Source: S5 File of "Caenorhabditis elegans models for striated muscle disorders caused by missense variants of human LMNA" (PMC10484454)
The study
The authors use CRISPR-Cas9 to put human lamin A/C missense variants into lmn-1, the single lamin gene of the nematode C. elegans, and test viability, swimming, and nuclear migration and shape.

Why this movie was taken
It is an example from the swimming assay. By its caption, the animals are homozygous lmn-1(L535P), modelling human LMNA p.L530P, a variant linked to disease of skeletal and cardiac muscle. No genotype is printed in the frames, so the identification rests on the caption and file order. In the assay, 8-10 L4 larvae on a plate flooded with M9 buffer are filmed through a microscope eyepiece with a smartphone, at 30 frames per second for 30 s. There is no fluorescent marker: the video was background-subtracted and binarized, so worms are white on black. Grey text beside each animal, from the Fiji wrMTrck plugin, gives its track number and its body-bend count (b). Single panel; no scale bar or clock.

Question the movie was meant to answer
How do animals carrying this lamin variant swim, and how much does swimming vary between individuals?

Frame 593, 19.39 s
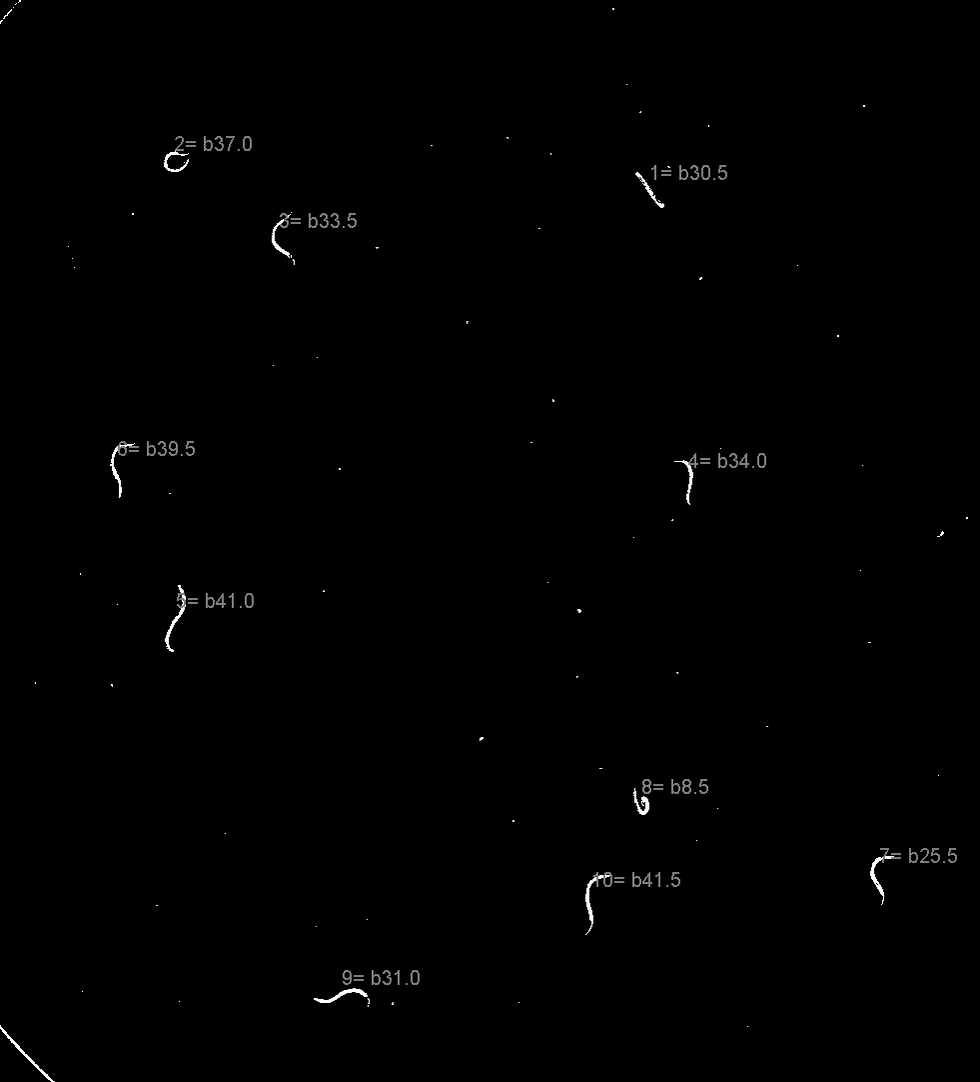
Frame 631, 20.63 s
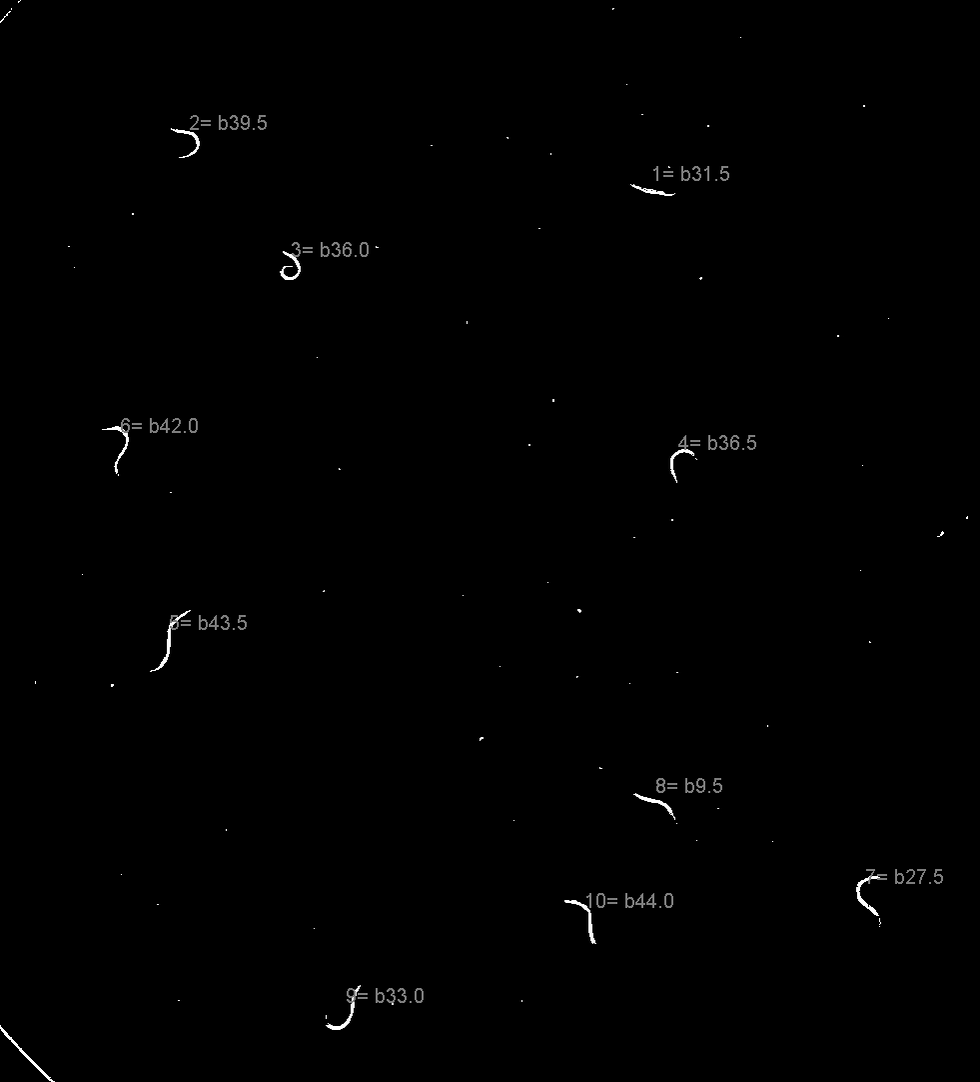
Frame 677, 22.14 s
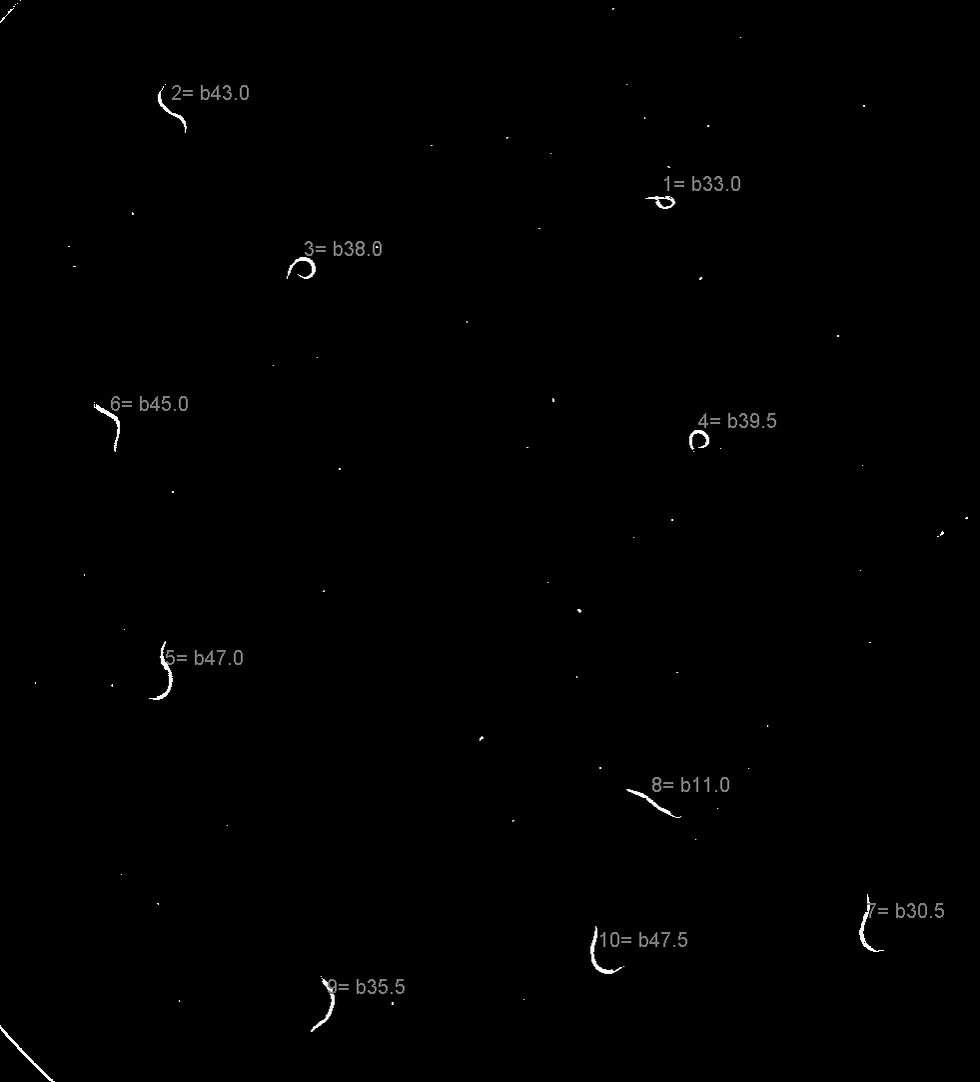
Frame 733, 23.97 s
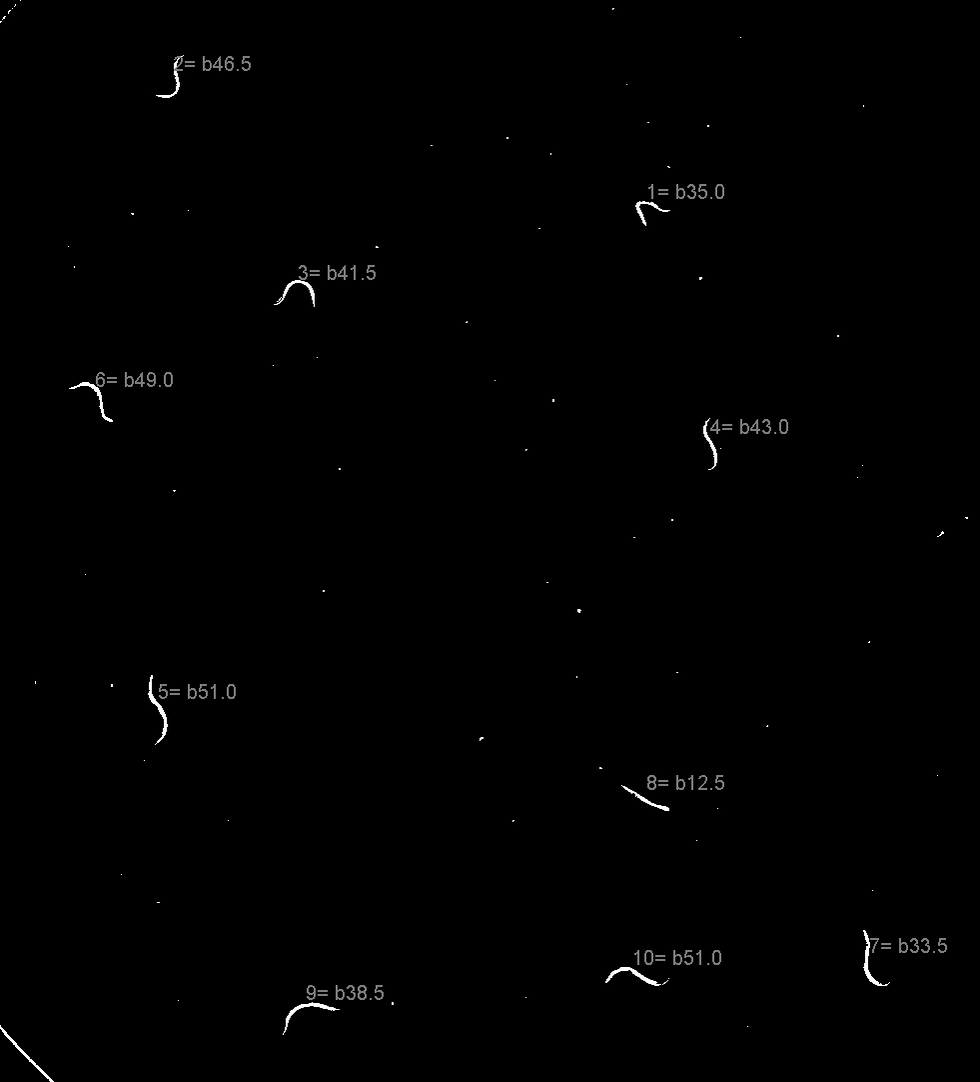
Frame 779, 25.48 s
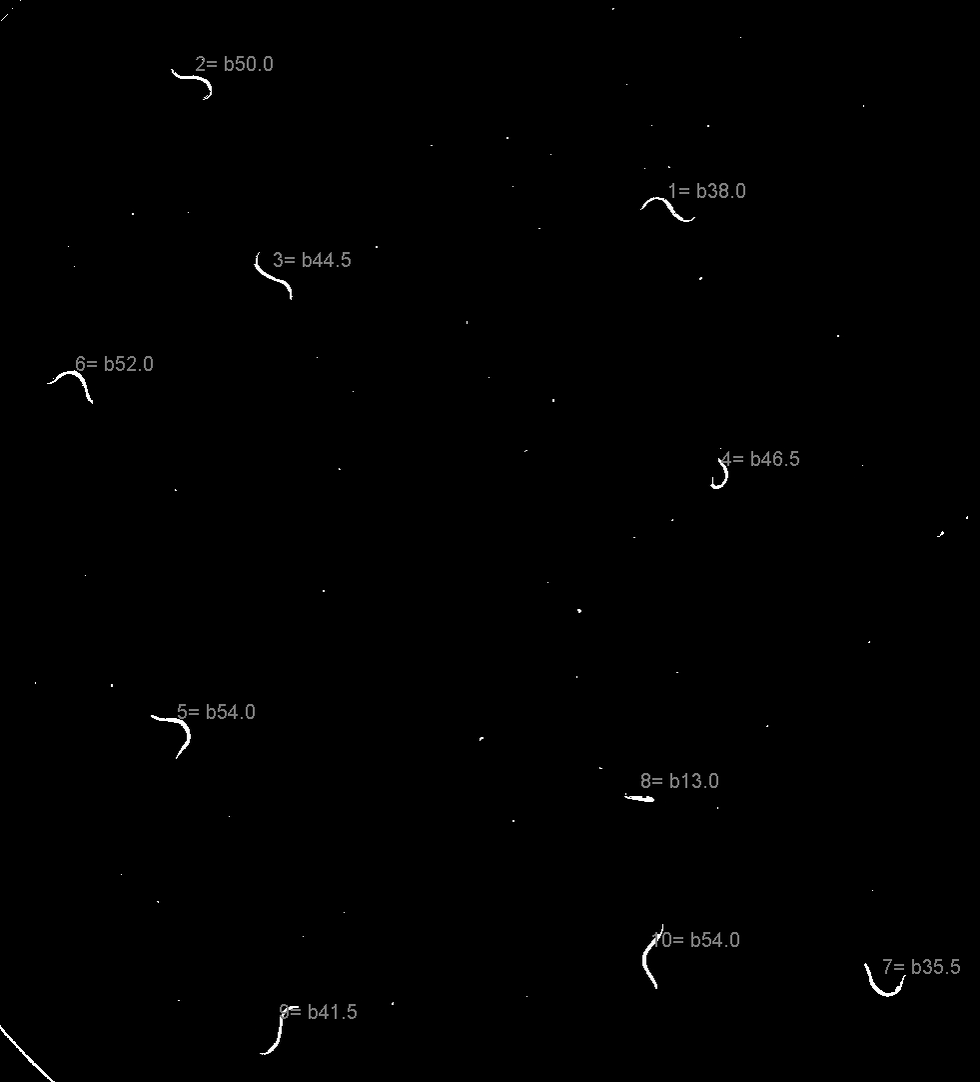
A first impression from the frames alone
Several larvae share almost exactly one swimming tempo; individuals differ mainly in time lost to pauses. Seen: from 17.98 to 30.00 s the counts go 34.0 to 59.0 (larva 2), 30.5 to 55.5 (larva 4), 38.0 to 63.0 (larva 5) and 38.5 to 63.5 (larva 10), so each gains 25.0, or 2.08 per second. To 28.89 s larva 6 gains 22.5 and those four gain 22.5-23.0. Larvae 5 and 10 start far apart, yet they stay within 0.5 count of each other in every sampled frame over about 63 cycles. Larva 6 falls 1.5-2 counts behind larva 5 by about 12 s, then stays 1.5-2.5 behind. Larvae 2 and 4 lose counts in coils near 17-18 s and restart at the shared rate without catching up. Inference: the oscillator and body mechanics have a narrow preferred tempo, and variation between animals is mostly how long the rhythm is gated off. If the lamin variant is present, mean bends per 30 s would mix two traits: intrinsic tempo, hardly varied here, and interruption, strongly varied. A cap set by tracker smoothing or a minimum bend interval is the main alternative, although earlier notes saw postures reverse with each 0.5 count.

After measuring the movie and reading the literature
Similar swimming tempo in most, not all, larvae
In one swimming video, eight of ten worm larvae beat at close to two cycles a second during clean swimming, but one swims steadily a fifth slower and one has no regular rhythm, so tempo differs too, and the video's mutant caption does not fit the paper's own graph.

First, what cannot be tested here: the cause of the shared tempo, any lamin effect, and the genotype, because the raw spreadsheet was unavailable and no perturbation was made.

A nematode in liquid bends from side to side about twice a second. The first reader saw four larvae gain identical bend counts and proposed that tempo is nearly fixed while individuals differ mainly in pauses.

The rhythm is real. Curvature measured without the plugin gives 63 cycles each for larvae 5 and 10, matching their labels, so a counting cap is very unlikely; the method also recovers synthetic signals of 1-3.5 Hz. Eight of ten larvae run at 1.94-2.11 per second in clean cycles, a 3% spread. This depends on the filter: admitting cycles up to 1.2 s widens the same eight to about 8%.

The strong claim fails. Larva 7 swims without interruption in the second half at about 1.64 per second. Larva 6 falls behind through slightly lower tempo, not pauses. Larva 8 is arrhythmic. In nine rhythmic larvae, continuity explains 58% of count variance and tempo 42%; without larva 7, 80% and 20%, with two totals estimated and coil miscounts included. The exact ties are ordinary: in simulation a pair stays within half a count in 98% of runs and four animals tie in 25%. Larvae 5 and 10 are not phase-locked.

Elsewhere, the result is mixed. I first found wide spreads of 15-32% in all four other movies, but few animals there swim steadily. Using the same method on sustained swimmers, S3 gives 4-7% in 6-7 animals; the other three have too few. A shared plate tempo thus appears in one of one testable clip.

The lamin reading is unsafe. Fig 3A matches this clip at about frame 257-259, with no genotype named. Fig 3B has no homozygous L535P animal above about 1.8 bends per second, yet four of ten larvae clearly exceed that under either frame rate and a fifth is borderline; the wild-type column reaches 2.2. Caption and plot therefore disagree, unless the plotted values were computed differently.

The idea is in print. CeleST measured 30 s swims by curvature, found favoured median rates hidden by means, scored curling separately and stressed individuality. Brief rests and quiescent bouts are described too. The source paper gives means, their spread and a score. What remains is a caution: mean bends mix tempo, pauses and missed coils, and this clip's genotype needs checking.

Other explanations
1. Tracker cap or smoothing. Against: curvature without the plugin gives the same 63 cycles in larvae 5 and 10, my fit recovers synthetic 1-3.5 Hz signals, and plotted animals reach about 2.5/s. wrMTrck itself was not run on synthetic worms. About 2%.
2. Narrow set point with variation mostly from gating. For: clean-cycle CV 3% in 8 larvae, continuity 80% of variance without larva 7, S3 CV 4-7%. Against: larvae 6 and 7, filter dependence, tempo 42% of variance with larva 7, wide spread in poor swimmers of other movies. Fair as a description of most larvae here; about 15% as the full account of variation.
3. Common clock or coupling between larvae. Against: tempo correlations 0.22, 0.23 and -0.17, wandering phase. About 2%.
4. Some lost counts are plugin failures in coils. For: larvae 2 and 3. Against: larvae 1 and 8 have long non-rhythmic stretches, and coil flips can inflate my count. About 50% for those two larvae.
5. Chance and selection produce the exact ties. For: 98% and 25% in simulation. About 85% for the exactness, not for the cluster itself.

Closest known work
Nearest: PMC4102393 (CeleST), opened (its figures not viewed). Same: curvature-based rate over 30 s swims of many C. elegans, curling scored apart from rate, medians preferred because changes during a trial skew means, about 14% of wild-type animals clustering at favoured median rates that mean rates hide, and marked individuality. Differs: wild-type adults, several favoured rates, no lamin variant. Left as new: only the example in these larvae, of uncertain genotype.
PMC7478975, opened: swimming interrupted by brief 'posing' rests from subsecond upwards; adults over days, no tempo comparison.
PMC2834598, opened: episodic swimming and quiescence under genetic control; minute-long bouts.
PMC10751582, opened: same swimming assay on another lmn-1 strain, mean rates only.
PMC10484454 (source), opened. PMC4277086, PMC7986531 and PMC8560089: search hits only, not opened.

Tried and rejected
My own first conclusion, that tight tempo is absent in 4 of 4 other movies (CV 15-32%), was rejected: it relied on few windows from poor swimmers, and with sustained swimmers or the same zero-crossing method S3 is as tight as this movie. Tracker cap: rejected. Coupling or common clock: rejected. Duplicate consecutive decoded frames: none. Body length as the cause of larva 7's slowness: 71.5 px against 72.4 px for larva 10, so not apparent. Exchange of captions S1 and S5: suggestive (S1 'wild type' has animals at 0 and 4 counts, highest label readable at the end 37.5), but label 4 is cut off and duration is unknown; not claimed.

